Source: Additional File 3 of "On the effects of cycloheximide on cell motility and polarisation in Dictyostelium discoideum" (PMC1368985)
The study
The authors treat Dictyostelium amoebae with cycloheximide, a protein synthesis inhibitor, and compare endocytosis, movement, and the distribution of signalling and actin markers in treated and untreated cells.

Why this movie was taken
It is the untreated control for the ABP120 marker (the caption's ending mentions cycloheximide, but its title says without; this wording appears to be an error). Aggregation-competent Ax2 amoebae express GFP fused to the actin-binding domain of ABP120, a reporter of polymerised actin. They settled on a chambered coverglass for about 10 minutes, then were challenged with a micropipette containing 1 µM cAMP, a chemoattractant, entering from the right. Single panel: confocal sections, 60× objective, fluorescence merged on grey DIC; colour runs from red (low intensity) to white (high). Images are stated to be every 2 s, played at 6 frames per second; the file contains repeated frames. No clock or scale bar is visible in the two frames checked.

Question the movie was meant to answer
How are the actin reporter, cell shape and cell position distributed over time relative to the micropipette in untreated cells?

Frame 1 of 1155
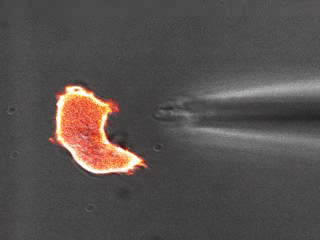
A single aggregation-competent Dictyostelium amoeba lies beside a micropipette of cAMP, the signal starving cells use to find one another. In this species, cAMP binds G-protein-coupled receptors spread over the surface, and Ras, PI3-kinase and other pathways then promote branched actin assembly on the side nearer the source. Myosin II meanwhile stiffens and contracts the flanks and rear. The GFP-tagged actin-binding domain of ABP120 (a filamin) binds filaments, with unbound reporter probably filling much of the cytoplasm. It does not bind all filaments equally: in other work this domain lit the cortex and new protrusions, but was often sparse at the actin-rich front of cells already migrating up a cAMP gradient (PMC2275727). Strong signal is therefore better evidence for actin than weak signal is for its absence. As the untreated control, this cell shows how actin is steered when protein synthesis is intact.

The cell is already active but not committed to one front. ABP120 reporter forms a nearly continuous cortex, including the side away from the pipette. The body is bent, with its concave side facing the tip. Two regions project on that side: a short, ragged protrusion, and a longer arm ending in actin-rich spikes, probably filopodia. These may be competing pseudopods. At the end opposite the long arm, actin surrounds a small dark gap, possibly a ruffle or macropinocytic cup. One frame cannot show whether this shape is a response to cAMP or predates it.

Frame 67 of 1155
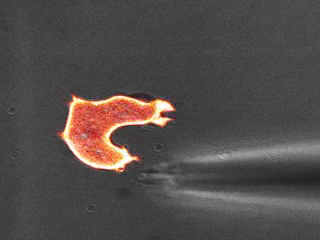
The cell has built a new front by assembling actin where the cAMP source faced it, turning the short, ragged protrusion into its dominant pseudopod. Polymerised actin first filled this protrusion almost throughout, and the protrusion then lengthened past the other arm. As it extended, ABP120 reporter became concentrated at its tip and along a thin cortex, while the interior came to resemble ordinary cytoplasm. This suggests that the dense network was dismantled behind the advancing edge and cytoplasm flowed in, probably helped by contraction elsewhere.

The pipette was then moved beside the older arm, yet the new pseudopod kept extending before slowing, so an established front does not switch off at once. Its tip now forks around a gap, either splitting or forming a cup. The older arm has drawn back slightly, keeping actin-rich spikes but showing no comparable burst yet. The earlier ruffle-like gap disappeared, consistent with a transient structure.

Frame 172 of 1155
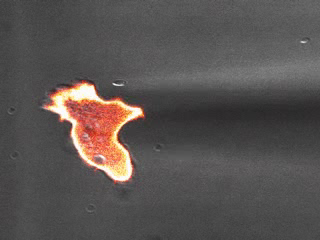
The cell has switched its front twice, each time assembling actin near the pipette's new position. The older arm responded first: ABP120 reporter spread into a broad cap at its tip and the arm extended, while the former leading pseudopod lost its fork and began to shorten. When the pipette moved to the opposite flank, the older arm's cap thinned to ordinary cortex. After a lag with the tip already in place, a spiky corner near the pipette, until then part of the cell's back, erupted into a wide, actin-filled lamella, which is still growing.

A former rear can therefore become a front without the cell turning around. Local cAMP receptor signalling probably triggered branched actin assembly there, while competition for a shared activator or actin supply, or global inhibition, weakened the other fronts. The former leading pseudopod is now a short point, and the older arm is smooth and rounded, consistent with its becoming a contractile rear.

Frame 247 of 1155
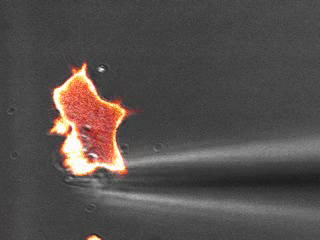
The cell has reversed its front again, and this time the order of events is clear: the old front lost its dense actin before the new one formed. As the pipette moved away, the lamella kept advancing briefly, then its ABP120-marked network thinned to ordinary cortex. With the tip beside the older arm's flank, that flank at first stayed smooth. After a lag it erupted into a thick, ragged, actin-filled lamella, with a separate ruffle nearer the cell's waist. Loss of local stimulation, or the network's own turnover, therefore probably sufficed to end the old front, without a rival competing for actin.

The cytoplasmic signal brightened as the old network faded and dimmed as the new one grew, suggesting that reporter moved between free and filament-bound pools. The older arm was thus not a committed rear, as I had suggested. The shrinking point of the former leading pseudopod trails a thin spike, probably a retraction fibre.

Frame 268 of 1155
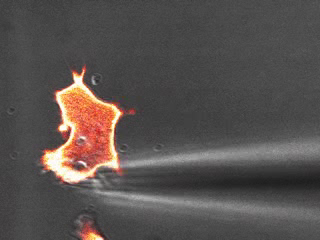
The cell is consolidating its newest front beside the cAMP source, turning a solid burst of actin into a spreading pseudopod. The lamella first widened outward while densely filled with ABP120 reporter. Its base then began to clear, leaving the strongest signal in a ragged band along the advancing edge. Assembly probably continues at the membrane while older filaments are dismantled behind it, as in the first pseudopod.

The ruffle at the waist shrank to a small knob, so it lost out to the lamella nearby or simply reached the end of its life. The opposite end is drawing in, tapering to a neck with thin spikes, probably retraction fibres still attached to the glass, which suggests that it now acts as the rear.

Cytoplasmic signal rose there while the lamella was still dense. Reporter exchange with the front, which I proposed earlier, therefore cannot fully explain it; thickening of the contracting rear may contribute. A second cell is advancing toward the tip. Its leading part carries little reporter in this section while the part behind it is bright, probably because the leading part rides above the optical plane.

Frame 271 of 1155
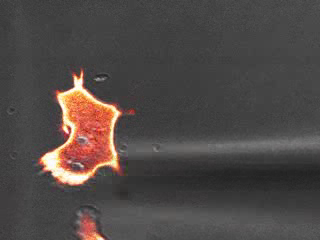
The cell keeps driving its newest front forward even though the cAMP source is being moved: the pipette's tip has lost its sharp outline while the cell stays in focus, so the pipette has probably been lifted or is being repositioned. The lamella's edge has crept slightly outward, and its base has cleared further, leaving ABP120 reporter in a narrower band along the margin. Filaments behind the edge are therefore still being dismantled while assembly probably continues at the membrane.

This is only about one image, or 2 s, later and too soon to expect a response to the pipette's movement. Earlier fronts also outlasted its departure briefly, and some cAMP probably lingers near the cell. The body at the opposite end has drawn in a little and its spiky neck has moved in with it without shortening, as expected of a rear withdrawing behind a tethered tail. The waist ruffle has dwindled to a thin hook, consistent with a failing protrusion.

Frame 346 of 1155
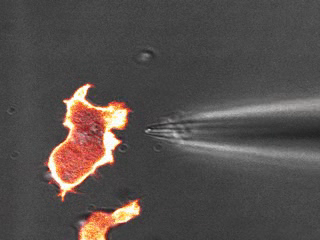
The cell has abandoned its front a fourth time and is building two new ones on the flank facing the relocated cAMP source. The old lamella narrowed to a small tip and then to ordinary cortex while the new flank was still smooth between its corners. This again suggests that losing local stimulation, or the network's own turnover, ends a front without a rival.

About 10 s after the tip came into place, the flank's two spiky corners responded, first the one farther from the old front, then the other. ABP120 reporter filled both protrusions, the second spreading along the flank. These corners may be primed by existing filaments or membrane curvature; whether one front will win is not yet clear.

Cytoplasmic signal dimmed most beside the new fronts, consistent with local recruitment of free reporter. The neighbouring cell sent an actin-rich pseudopod sideways toward the tip at about the same time, supporting a shared cAMP cue. The old front now bears thin spikes, probably retraction fibres. The neck at the opposite end, the rear until now, persists as a short, bent, actin-rich stalk, and the waist hook has been absorbed.

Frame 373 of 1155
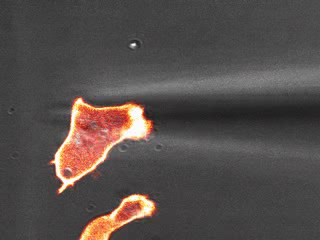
The cell has settled its two competing fronts by fusing them rather than letting one win. Actin filled the gap between them, directly facing the cAMP source, making one broad lamella. That lamella then narrowed into a single pseudopod: its flank toward the rear smoothed to ordinary cortex, and its base cleared, leaving a dense ABP120-marked cap at the advancing tip. Mutual reinforcement by local signalling, followed by restriction of assembly to the tip, would explain this.

The pipette has since been lifted, its blurred outline now passing over the cell to the far side, yet the cap persists and still advances slightly, again showing a front briefly outlasting its source's move. The actin-rich stalk left by the previous rear's neck has retracted to a small point and the waist has filled out, consistent with cytoplasm being redistributed as the cell reorganises. The end that was the old front keeps its spikes and now lies at the rear; a round, reporter-poor compartment has become distinct there, possibly the contractile vacuole or a macropinosome. The neighbour's pseudopod has lengthened and likewise cleared behind an actin-rich tip.

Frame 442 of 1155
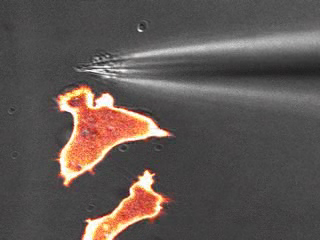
The cell has dismantled its fifth front and rebuilt at an earlier one, now that the cAMP source sits across from it. The old cap thinned to a tapered, spiky point before any new front was obvious, as in previous reversals. Cytoplasmic signal rose briefly just behind the fading cap, consistent with local release of ABP120 reporter as filaments came apart.

After a lag of about 8 to 10 s with the tip in place, the retracted point nearest the source filled with actin first, supporting the idea that corners are primed. Yet the smooth flank beside it also erupted, so a corner is not required. A third small bump farther along vanished. The corner front has widened and cleared inside, while its neighbour is still a solid knob.

The second cell likewise lost its cap and sent a new protrusion from the flank facing the source. The round compartment at the rear shrank as another swelled mid-cell and then faded, which favours contractile vacuoles filling and emptying over a macropinosome.

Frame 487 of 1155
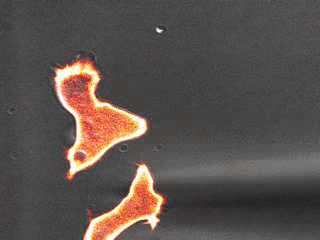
The cell has resolved its two fronts by letting one win, unlike the earlier pair that fused. The corner pseudopod lengthened on a widening neck, while its neighbour, a solid actin knob, shrank and was absorbed. The knob was already shrinking with the cAMP tip in place nearby, so loss of stimulus cannot explain its decline; competition for an activator or actin machinery, or the knob's own turnover, probably does. The winner's cap thickened and kept advancing after the pipette was lifted, again outlasting its cue. Behind it the cytoplasm is reporter-poor, consistent with local recruitment, although a thin neck could look similar.

The old front's spiky point retracted into a smooth, rounded end. At the rear, the round compartment refilled and enlarged, supporting a contractile vacuole, though no discharge is visible.

The second cell's new protrusion lost its dense actin before the pipette moved, and a spiky knob then grew at another corner, possibly spontaneously or because cAMP shifted as the pipette lifted.

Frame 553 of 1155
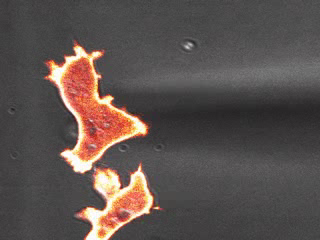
The first cell has turned its spiky rear into a front, while the second has grown a new pseudopod toward the same cAMP source between them. In the first cell, the old cap shrank to a tuft as the pipette descended. ABP120 reporter then formed a thin, ragged band at the former rear, which thickened into a solid cap after a lag. The old front still sprouts actin-rich spikes, so suppression of assembly away from the source is incomplete.

The second cell first ruffled at several places around its edge as its cytoplasm dimmed, before the tip was in focus. This suggests a brief, widespread response to arriving cAMP that recruited free reporter. Its distal cap then faded, while a ruffle facing the tip swelled into an actin-filled lobe, with a smaller protrusion beside it.

The first cell's round compartment collapsed to small remnants as the rear became active, strengthening the case for contractile vacuole discharge. Both new fronts remain as the pipette lifts again.

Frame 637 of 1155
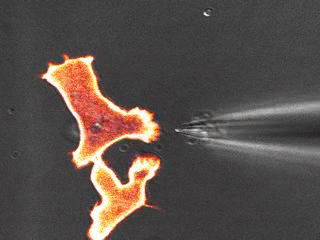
Both cells have redirected actin assembly to the corners facing the relocated cAMP source, turning two pointed, fairly quiet corners into fronts at about the same time. Their previous fronts faded first, while the pipette was still out of focus, again arguing that an old front can end without a rival. Once the tip was in place, ABP120 reporter gathered at each corner. The first cell's corner swelled into a solid cap, then widened as its base cleared; the second's became a ragged lobe around a reporter-poor gap, perhaps a cup or fold. Cytoplasmic signal fell behind the first cell's cap and rose at its far end, whose spikes shortened, consistent with local recruitment and a contracting rear.

The two former fronts met and remain joined by a narrow, actin-rich contact, probably through adhesion proteins made during aggregation. Contact might have helped quiet them, but loss of cAMP is sufficient. The first cell's round compartment swelled and then shrank, further supporting a contractile vacuole cycle.

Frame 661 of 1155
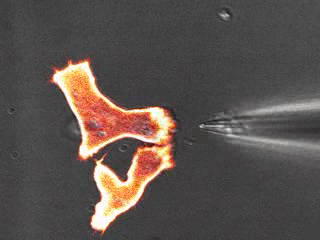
Both cells are turning their new fronts into polarised pseudopods and pulling the rest of their bodies along. The first cell's dense cap advances as its base clears, and the reporter-poor interior now contains visible organelle texture, so cytoplasm is moving in behind the cap. The gap in the second cell's lobe widened into ordinary, dim cytoplasm as the lobe lengthened. It was therefore probably the clearing base of a pseudopod, not the cup or fold I suggested. There, ABP120 reporter thinned along the side edges and stayed densest at the corner toward the cAMP source, consistent with assembly being restricted to the best-stimulated edge.

The adhesion between the former fronts stretched into thin strands and then parted, leaving spikes on the second cell. Traction from the new fronts and contraction of the old ones probably broke it. Both far ends drew in, and the second cell's lone flank spike disappeared. The pipette has just backed away, too recently to judge a response.

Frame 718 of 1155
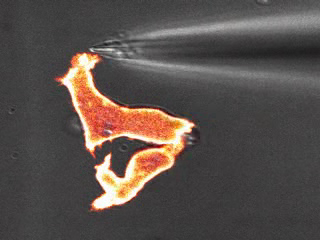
The first cell has reversed again, turning its spiky rear into a front, but the handover was different this time. Its old cap thickened and advanced as the pipette moved away, and was still dense when the corner nearest the new tip began to bulge. The cap then shrank to a tapered point while the corner grew into a knob and then a ragged, ABP120-rich lobe. This overlap leaves room for competition between fronts as well as loss of stimulus. The neighbouring spiky corner stayed small, so proximity to cAMP probably decides which primed corner erupts. Cytoplasmic signal rose behind the fading cap, consistent with reporter released from filaments.

The second cell's front lost its dense margin earlier, leaving a narrow extension pressed against the first cell's old cap, probably by adhesion. Its far end drew in, while its inner spiky point became a small, ragged protrusion broadly toward the source. This could be a weaker, distant cAMP response or spontaneous activity.

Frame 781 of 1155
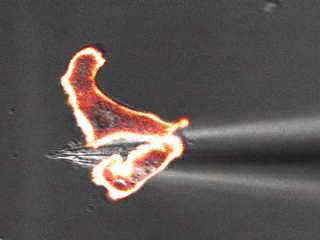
Both cells have switched from a single local front to a wide burst of actin that spread along the cortex, probably a response to a sudden rise in cAMP. The first cell's latest front had widened, cleared at its base and thinned to spiky cortex as the pipette left. The tip was then pushed briefly between the cells. About 2 s later, the second cell's spiky arm and the first cell's near outer flank thickened with ABP120 reporter together; one image after that, so did the first cell's distant old front. The cytoplasm of both cells dimmed sharply enough to expose organelle texture. This opposite change favours recruitment of free reporter to new filaments over bleaching.

The burst did not cover the whole edge. The first cell's concave flank, turned away from the tip, lost cortical signal instead, and actin is thickest around the gap and on the outer flank near the tip. A directional bias therefore remains, perhaps with competition for reporter or actin. In other work, a global cAMP stimulus enriches peripheral F-actin within seconds (PMC3795335). Here, the old front's spikes also smooth over and the second cell's spiky arm draws in, but contact with the pipette could contribute.

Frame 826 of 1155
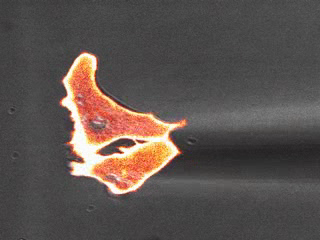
Both cells are moving from the widespread actin response to local fronts, as expected if the global response adapts while a cAMP gradient persists. With the tip still in place, ABP120 reporter thinned along the first cell's far arm and the second cell's outer flank, while both cytoplasms brightened and hid much of the organelle texture. This reversal supports reporter release from disassembling filaments, and again argues against bleaching.

Dense actin persisted or grew at the two corners closest to the tip. The second cell's deep, actin-lined indentation flattened as its nearby corner extended, and the first cell's corner thickened into a ragged lobe. In other work, a second, slower phase of actin assembly after the initial cAMP peak accompanies pseudopod extension, which fits this sequence.

The fronts met alongside the pipette, enclosing a gap between the cells; shared attraction probably brought them together, and adhesion may now hold them. The pipette has just been lifted, but both fronts remain.

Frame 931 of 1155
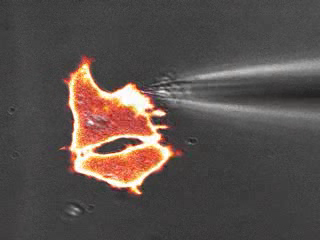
The first cell has reversed once more, raising a front from the smooth, concave flank facing the relocated cAMP source. Its old front faded first: the dense actin where the two cells met thinned to ordinary cortex while the new flank was still smooth, even after the tip had come into place. Small ruffles appeared along the flank after a long lag, about 18 s, and quickly thickened into a solid, ABP120-rich lamella now reaching the pipette. The spiky corner nearby only sprouted more spikes, which weakens my idea that corners are primed; local receptor stimulation probably matters more.

The first cell's cytoplasm did most of its dimming just before and as the first ruffles appeared, then stayed low while the lamella grew severalfold. Recruitment into the lamella alone therefore does not explain it; earlier binding elsewhere in the cortex or a change in thickness may contribute. Its far arm tapered from a rounded end to a spiky point, consistent with a retracting rear.

The second cell built no comparable front, although its cytoplasm dimmed over the same stretch, suggesting that it also sensed the cAMP. It lies behind the first cell, so it may receive a weaker signal. The contacts on either side of the gap outlasted the fronts that made them, supporting adhesion.

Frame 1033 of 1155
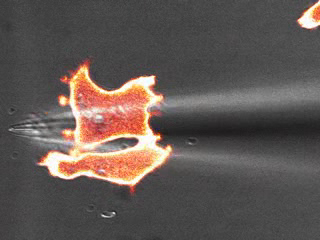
The second cell has taken over as the main responder, raising a pseudopod from its corner near the cAMP source, now on the far side of both cells. An actin tuft at that corner grew into a solid knob, then lengthened quickly. Its interior has cleared, leaving ABP120 reporter densest at the tip, the same burst-then-clearing sequence the first cell used. This cell can therefore still build a strong front, so its earlier weak response probably reflected its position behind its neighbour.

The first cell's lamella outlasted the pipette's departure, then thinned to ragged, spiky cortex. Its flank facing the tip has produced only small knobs, although it lies at least as close as the second cell's corner. Proximity alone therefore does not decide which site erupts; corner priming, which I had downplayed, or lingering activity at the old front could explain the difference.

The cells remain attached, although the contact nearest the new pseudopod looks fainter. A third cell has entered behind an actin-rich protrusion.

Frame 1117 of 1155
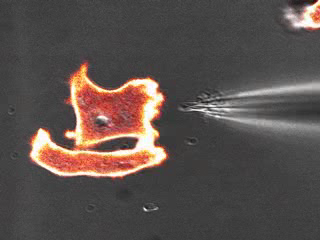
The first cell has restarted actin assembly along the flank of its previous lamella, now that the cAMP source is back beside it. While the pipette was lifted, this flank stayed thin and spiky. With the tip in place it was at first little changed, then thickened quickly into a row of ABP120-rich ruffles reaching from the upper corner to the contact with its neighbour. The cytoplasm dimmed, consistent with recruitment of free reporter. Assembly along the whole facing edge suggests broad receptor stimulation, although residual filaments may have primed it.

The second cell's pseudopod kept spreading after its cue left and split into two points. The outward one then rounded off, while the other curved up as an actin-rich knob, so this distant front persists but is reshaped. Its opposite corner, nearer the tip, became blunter and brighter, and its flank spike was absorbed. The first cell's small knobs on the abandoned side mostly shrank, consistent with failing protrusions. The contact nearest the source thickened with actin, so the cells remain joined there.

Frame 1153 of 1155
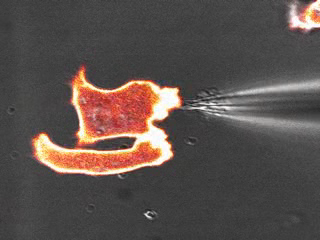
The first cell has focused a broad response into one pseudopod aimed at the cAMP source. Its row of ruffles merged into a solid, ABP120-rich knob that extended until it reached or nearly reached the pipette tip, while the upper corner thinned to smooth cortex. With the tip held in place, this fits assembly being restricted to the best-stimulated stretch of membrane. The knob's base is only starting to clear, so it is still in the burst phase.

The second cell is also re-forming its front at the end nearer the source. That corner broadened upward and outward and ordinary cytoplasm entered behind it, so much of the actin I assigned to a thickened contact probably belongs to this new pseudopod. Its distant knob meanwhile lost its dense actin.

The first cell's round compartment shrank away early, consistent with contractile vacuole discharge, and its last flank knob was absorbed. To the end, these untreated cells keep redirecting actin toward cAMP, usually by building new fronts rather than turning.

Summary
Aggregation-competent amoebae steer by assembling actin where cAMP receptors are most strongly stimulated, probably through Ras and PI3-kinase signalling, which this movie does not show. Each image is held for five file frames, so at the stated 2 s per image one frame is 0.4 s and the movie spans about 7.7 minutes.

The first cell began with a nearly continuous actin cortex (frame 1) and raised a pseudopod toward the pipette by frame 67. Each time the pipette moved, the cell usually dismantled its front and, after roughly 3 to 18 s with the tip in place, built another nearby, even from a former rear (frames 172, 247, 346, 442, 553, 637, 718, 931). New fronts typically started as solid actin, then cleared at the base and stayed dense at the edge. Paired fronts fused by 373, but one outlasted the other by 487.

A second cell made comparable fronts and joined the first. When the tip was pushed between them, actin thickened over wide stretches of both cortices but not on the first cell's concave flank (781), then became local again (826). Both cells were still redirecting actin toward the pipette at 1153.

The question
The movie answers this clearly for the reporter and shape, and partly for position. ABP120 reporter marks the whole cortex but becomes densest in protrusions facing the pipette, usually after a lag (frames 67, 247, 553, 1153). The main exceptions are old fronts that persist for some 10 s, spikes away from the source, and the widespread response at 781. Shape changes from bent to branched, tapered or broad as pseudopods replace one another. Protrusions reach the tip, but the first cell's body ends only about a quarter of its starting length from where it began, probably because the source kept moving. With few cells, one optical section and no scale bar, speed cannot be measured. The reporter is also selective: in other work it was often sparse at the actin-rich front of cells migrating in cAMP (PMC2275727), so cleared regions may still hold filaments. In the companion cycloheximide movie, the one cell followed stays rounded with only small protrusions, but cycloheximide's effect cannot be judged from one cell each.

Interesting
1. Old fronts often lost dense actin before a new one appeared (frames 247, 346, 442, 931), although they overlapped by 718. Loss of stimulation or intrinsic turnover may end a front without a rival. I am moderately confident; switching cAMP off without relocating it, while imaging active Ras and actin, would test this.

2. At 781, actin thickened along near and distant parts of the cells as cytoplasmic signal fell, yet one flank lost cortical signal; by 826 this had partly reversed. This suggests a wide but biased response that adapts, with reporter moving between free and bound pools. I am fairly confident of the pattern, less of the cause, because the pipette may have touched the cells. Uniform cAMP steps in a flow chamber, with buffer-only pipette controls, would separate these.

3. The site nearest the tip did not always erupt: a smooth flank did at 931, a corner of the second cell at 1033. Residual actin, curvature or shielding by the neighbour may bias the choice. I am unsure; cells of imposed shape in measured gradients would test it.

